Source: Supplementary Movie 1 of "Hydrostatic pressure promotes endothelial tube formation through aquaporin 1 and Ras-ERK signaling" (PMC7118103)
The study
The authors culture human umbilical vein endothelial cells (HUVECs), expose them to hydrostatic pressure of 0 mmHg (control) or +50 mmHg (about the average rise in blood pressure during exercise), and study how the cells sense and respond to it.

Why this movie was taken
It is the control in a set of live recordings of cell shape; the companion movie shows cells given pressure. No pressure is added here and no inhibitor is listed. For live imaging, cells were grown to high confluence on gelatin-coated glass-bottom dishes, kept in serum-free medium for 3 h, and filmed in a custom pressure chamber on a microscope. Single-panel phase contrast, no fluorescent marker. One frame every 15 s; the printed clock runs from -60 to 600 s. In the companion movie pressure starts 1 min after filming begins; zero here presumably marks the matching time. Scale bar 50 µm. The condition is not printed in the frames; it is taken from the file order and movie description.

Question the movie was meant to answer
Do the shape and area of the cells change over about 10 min without added pressure, and if so, how?

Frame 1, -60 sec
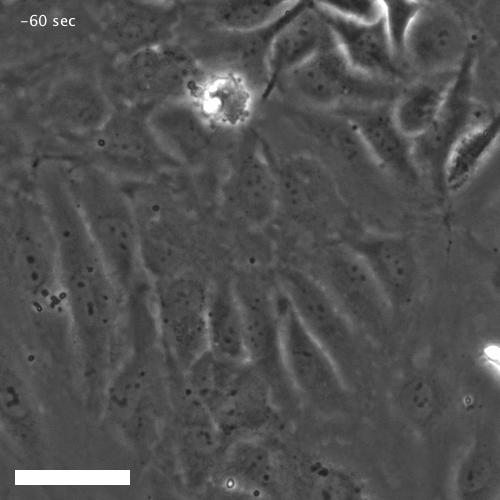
These are human umbilical vein endothelial cells, the lining of a vein, grown on gelatin into a crowded single layer. In endothelium generally, VE-cadherin junctions join neighbours, integrin adhesions hold each cell to its matrix, and actomyosin tension pulls against both. Cell shape and spread area reflect that balance, together with cell volume, which water and ion transport set. The study asks how a pressure rise might shift it; with none added here, the recording measures how much these cells change on their own, after 3 h without serum.

At the start most cells are well spread and so thin that they give little phase contrast, with nuclei and dark nucleoli visible through them. Many are elongated, and groups lie side by side, their thicker margins drawn as bright ridges, while borders between the flattest cells are hard to trace. Near the upper edge, some cells have steeper, brighter margins and narrow dark processes, suggesting thicker or partly retracted cells.

One cell stands out: rounded, strongly refractile and studded with small knobs, it has lost most of its spread contact. It is probably dying and blebbing, although a rounded mitotic cell or one loosely attached on top of the layer is possible; motion should help decide. One frame cannot show whether the spread cells are stable.

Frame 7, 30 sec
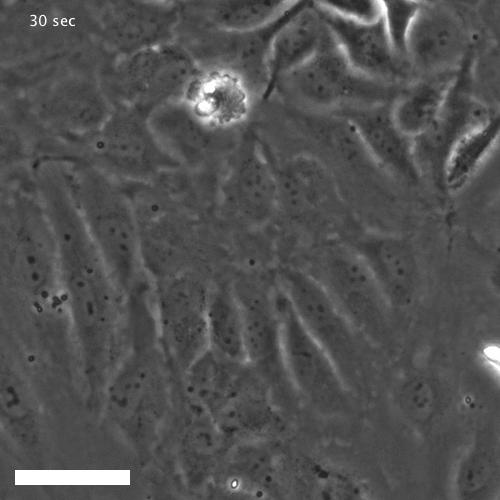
The spread endothelial cells hold their shape: the bright side-by-side margins, thin processes and nuclei keep their positions over 90 s, including across the clock's zero. Adhesion and contractile tension therefore appear close to balanced on this timescale, although the borders of the flattest cells are too faint to measure area.

The rounded cell is the active one. Its knobs change from frame to frame, the rim becomes more scalloped, its single large bright mass gives way to two lobes, and the dark knob beside it enlarges and comes up against the cell body. This supports blebbing: in other cells, myosin squeezes the cortex, membrane lifts off where cortical attachment fails, and cytoplasm fills the bulge within seconds. The body also shifts a micrometre or two while its neighbours stay put, so its anchorage is probably weak. Death remains likelier than division, as no cleavage furrow is visible, but reversible blebbing in a living, poorly attached cell is still possible.

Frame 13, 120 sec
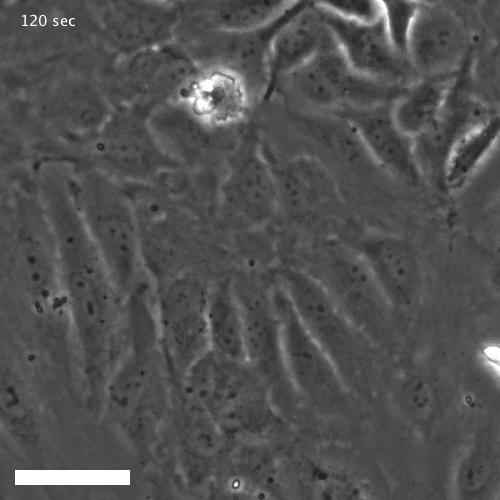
The rounded cell is still remodelling its surface, and its two sides now differ. Along the side facing the dark process, many small knobs flatten into a smoother, thinner rim. In other cells, blebs retract when actin and myosin reassemble beneath the bulging membrane, which needs ATP, so this cell probably still has a working cortex. On the opposite side, the broad grey bulge condenses within about 45 s into a compact dark sphere, which now sits a few micrometres out with a small bright bead between it and the body. This could be a fragment pinching off, as in apoptosis, but a thin tether may remain, so death is favoured rather than proven.

Among the spread cells, one just below shows a modest change: its short, bright margin thins and lengthens, probably as its edge flattens or shifts against its neighbour. Farther away, one end of a long border between two elongated cells begins to withdraw: a string of small dark dots at its tip darkens and moves about 3 µm along the border in 90 s, probably membrane and cytoplasm bunching as the tip loses its hold. Most other margins and nuclei stay put, so without added pressure the layer shows local adjustment but no general retraction.

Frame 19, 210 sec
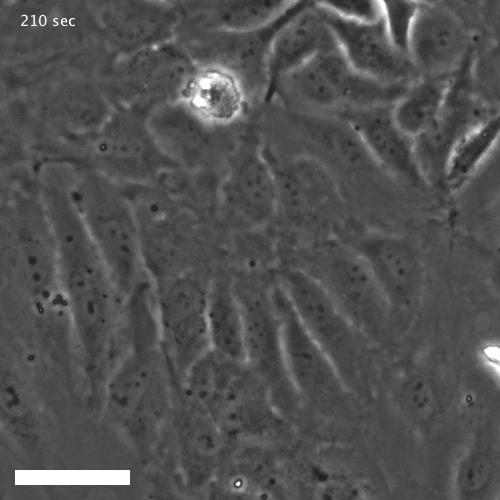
The rounded cell is still cycling its surface. The side facing the dark process, which had flattened, becomes scalloped again with broader lobes, and a small dark knob appears just outside it. Renewed bulging after smoothing fits repeated blebbing, with a cortex that still contracts and repairs. On the opposite side, the dark sphere pales and settles closer to the body rather than drifting off, so complete pinching off is not supported. It is probably still tethered, though a change in height or focus could also alter its contrast. Death and reversible blebbing both remain open.

The largest movement among the spread cells is a local retraction. At the withdrawing end of the long border, the scattered dark dots merge by about 180 s into one compact node, which travels about 5 µm along the border in 90 s, faster than before. The border's end shortens with it, so this is probably a cell tip hauled in by actomyosin and elastic tension as its adhesions release, with slack membrane and cytoplasm piling up in the node; vesicle transport alone would leave the border in place. The margin below the rounded cell becomes wavier and more distinct, probably from local ruffling or thickening. Most other elongated outlines hold, so one tip retracts without general contraction at 0 mmHg.

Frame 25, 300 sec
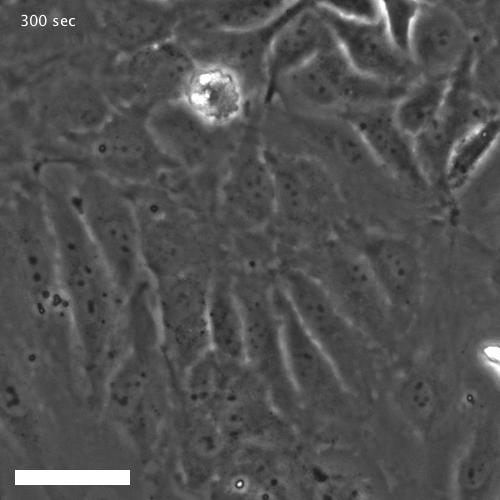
The rounded cell takes back its largest protrusion. The dark sphere that had looked like a possible fragment merges with the cell margin within about 30 s, leaving a broader, lobed bulge on that side, and by 300 s the body is rounder and more compact. This weakens my earlier reading of apoptotic pinching-off: the sphere was probably a bleb still joined to the cell, retracted as actin and myosin rebuilt beneath its membrane. It had stood out for nearly 3 min, somewhat longer than the 1 to 2 min retraction usually described for blebs (PMC4632591), so cortical repair here may be slow. The opposite rim stays scalloped, and the small dark knob beyond it remains separate. Reversible blebbing in a living cell gains support, but retraction alone does not exclude early death.

The retracting tip in the layer slows, its dark node moving about 2.5 µm in this interval, as expected if the released tension is running down or new adhesions are catching hold. Beside it, a rounded pale area is now closed off by a thin dark arc; it may be a small opening between cells or a thin lamella of a neighbour. Other traceable margins and nuclei hold position, with no coordinated retraction five minutes after the clock's zero, although the faintest borders still prevent an area measurement.

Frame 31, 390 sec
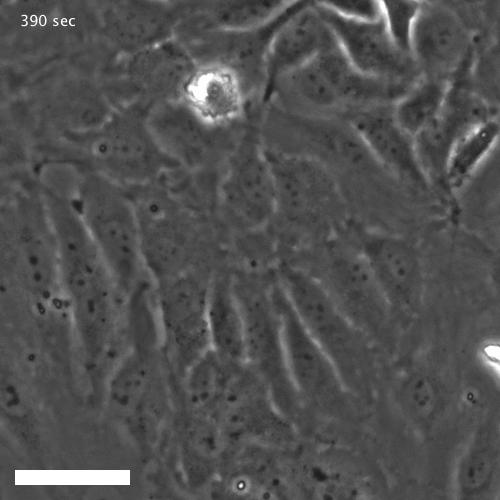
The rounded cell keeps reshaping without breaking up. Its two refractile lobes join between about 345 and 375 s into one crescent on the side away from the dark process, where the margin pushes outward a little. This reverses the earlier split of a single bright mass into two lobes, so that split was probably thick cytoplasm or overlapping blebs shifting, not fragmentation or division. Uneven cortical contraction could drive such flow, though a tilt of the cell would also alter the refractile pattern. Facing the process, the scalloped rim partly flattens again and the outline becomes more angular, another turn of the bulge-and-retract cycle. No fragment visibly separates over this interval, so a working cortex remains likely, but the cell shows no respreading and its fate is still open.

In the layer, the retracting border end slows further: its dark node moves only about 1.3 µm and keeps its compact form, so tension and adhesion there are probably nearing a new balance. Other nuclei and most traceable margins stay in place. At the tip of the dark process, a small pale web becomes slightly rounder, probably a local membrane adjustment. At 390 s the unpressurised layer still shows no collective contraction.

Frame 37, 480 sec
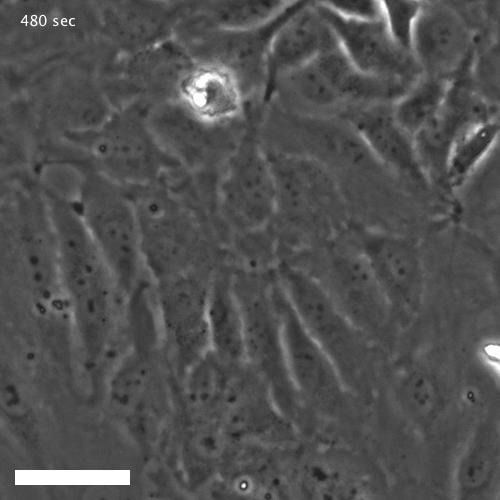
The rounded cell pushes out again on the side away from the dark process, where a dark-edged, lobed bulge advances about 2 µm, mostly by 435 s, and is still out at 480 s. The opposite margin barely moves, so this is probably local blebbing rather than displacement of the whole cell. Within the same side, the bright crescent resolves by about 420 s into a compact round lobe beneath a curved arc, and this arrangement persists. The earlier joining was therefore reversible, which fits cytoplasm and overlapping blebs being redistributed by uneven cortical squeezing, though tilt could contribute. The lower rim loses many of its small scallops while the new bulge holds, so contraction and repair are probably still out of step around the cell. No fragment separates and no furrow forms, leaving its fate open.

Among the spread cells, tension is visibly concentrated beside the refractile elongated cell at the field's edge. A small dark node there has crept about 5 µm toward that cell since the start, about 1 µm of it in this interval, and pale folds now fan out from it into the adjoining thin sheet, probably wrinkles drawn up by the pull. The rounded web at the process tip shrinks back. Most other margins and nuclei hold position, with no collective retraction at 480 s.

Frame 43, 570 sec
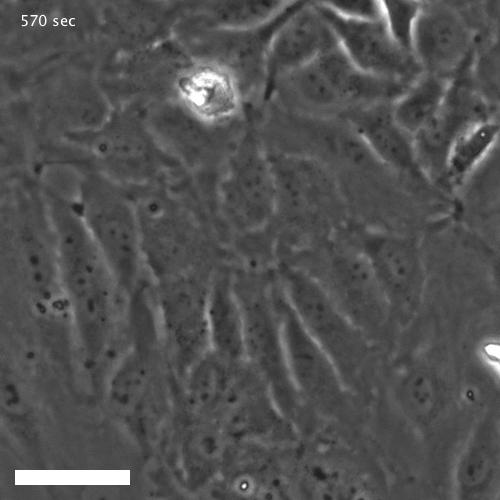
The rounded cell is still blebbing. On the side away from the dark process, its broad, lobed bulge has become a distinct dark-centred knob by about 525 s, which reaches roughly 1 µm further out by 570 s. Membrane there has probably lifted from a weak patch of cortex while neighbouring patches held or were repaired. The knob still touches the body, so it is not a shed fragment. The compact bright lobe loses its round outline and blends into a more irregular mass below the arc, probably as thick cytoplasm and overlapping blebs shift. With no breakup, furrow or respreading, its fate remains unresolved.

In the layer, the border end that retracted earlier has almost stopped, its node moving less than 1 µm, which suggests it has found a new balance of adhesion and tension. The node beside the refractile cell still creeps toward that cell by just under 1 µm, and the fold beside it lengthens, so pull persists there. Other traceable margins and nuclei stay in place. By 570 s, the spread cells show no coordinated contraction at 0 mmHg, although small changes in area cannot be excluded where borders are faint.

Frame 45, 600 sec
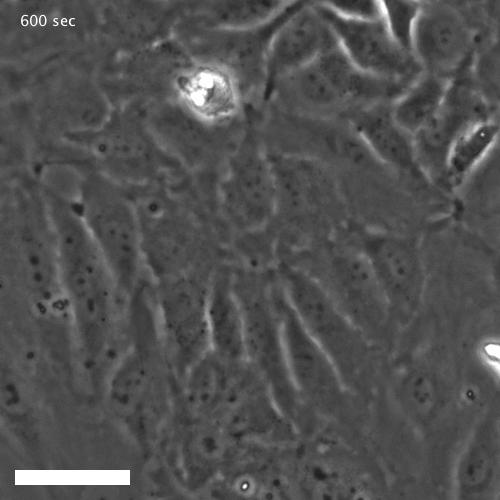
The rounded cell is still redistributing its contents at the end of the recording. Its irregular refractile mass and part of the overlying arc give way to two compact bright lobes, starting by 585 s and clear by 600 s. That returns it to a two-lobed arrangement like one seen earlier, so these are probably thick cytoplasm and overlapping blebs shifted by uneven cortical squeezing, though tilt could contribute. The dark-centred knob stays out and attached, so this bleb has neither retracted nor been shed. After 11 min without visible breakup, furrow or respreading, division has little support, but early death and reversible blebbing cannot be separated.

Most spread cells keep their traceable margins, processes and nuclei in place. Without added pressure, the layer as a whole therefore holds its shape over 10 min, but not every cell does: one border end has withdrawn by about 15 µm and stays retracted, its dark node still compact. Adhesion and tension are probably near balance across the layer and unbalanced at a few sites, while small area changes at faint borders remain unmeasured.

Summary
HUVECs keep their spread shape by balancing matrix adhesion and cell junctions against actomyosin tension, while ion and water transport set volume. From -60 to 600 s, without added pressure, most nuclei and long side-by-side margins keep their positions, so these forces are probably near balance across the layer. They are not balanced everywhere. One end of a long border between elongated cells withdraws by about 15 µm, fastest near 120 to 210 s (about 3 µm/min) and almost stopping by 570 s, and a dark node beside a refractile cell creeps 5 to 6 µm toward it.

The rounded, poorly spread cell blebs throughout. A dark sphere stands out by 75 s, is taken back by about 240 s, and a new bulge forms by 435 s, becoming a knob that is still attached at 600 s. Actin and myosin probably rebuild beneath retracting blebs, which would require energy. The body also moves 5 to 6 µm away from the dark process, rather more than half of it by 300 s, so its anchorage is weak; the small dark knob outside its rim then stays put as the cell moves off, so it probably belongs to the layer or is a remnant left behind. The cell neither divides nor visibly breaks up, and its fate stays open.

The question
Partly answered. Most traceable HUVECs show no large, coordinated change in shape or area over about 10 min. Matched surface details shift by a median of about 1 µm, roughly four-fifths of them by less than 2 µm, and together they give a net change in layer area well below 1%. Shape is not frozen: individual edges ruffle or retract (compare -60, 210 and 600 s), and the rounded cell continually reshapes. No widespread gaps open, though one rounded pale area about 15 to 20 µm across beside the retracting tip could be a small opening. The second control, with solvent, shows at least as much local movement, so this level is probably ordinary for unpressurised cells. Layer-wide displacement does not report single-cell area: the pressured companion field gives an equally small net change by the same measure, so the comparison needs outlined cells. Area cannot be measured for the flattest cells, whose borders are too faint. Margins sharpen until about 270 s and then soften again, so a slow focus change probably explains part of their crispness. This is one field.

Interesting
1. The rounded cell blebs for 11 min and takes back a large protrusion (75 to 240 s), a little more slowly than the 1 to 2 min retraction usually described (PMC4632591). It may be a living, poorly attached cell or one in early apoptosis. I am fairly sure of the blebbing, unsure of its fate. Annexin V, a caspase reporter, a membrane-impermeant dye and longer filming would separate these; ROCK inhibition would test myosin's role.

2. One end of an elongated border retracts about 15 µm and decelerates, its scattered dots merging into a dark node (30 to 600 s). The slowing fits adhesion release followed by recoil or contraction to a new balance; a neighbour's edge advancing is less likely but possible. I am sure of the movement, moderately sure it is retraction. Paxillin, VE-cadherin and membrane markers would help, and would show whether the pale area beside it is a gap or a thin lamella.

3. Near the refractile elongated cell by the field's edge, a faint beaded strand gives way to a compact dark node that moves 5 to 6 µm toward that cell, while pale folds fan out from it (-60 to 600 s). The cell's own end recedes by only about 1 µm, so the strand between them shortens. It is probably a point of concentrated tension. Confidence is moderate; F-actin imaging and laser cutting could test it.

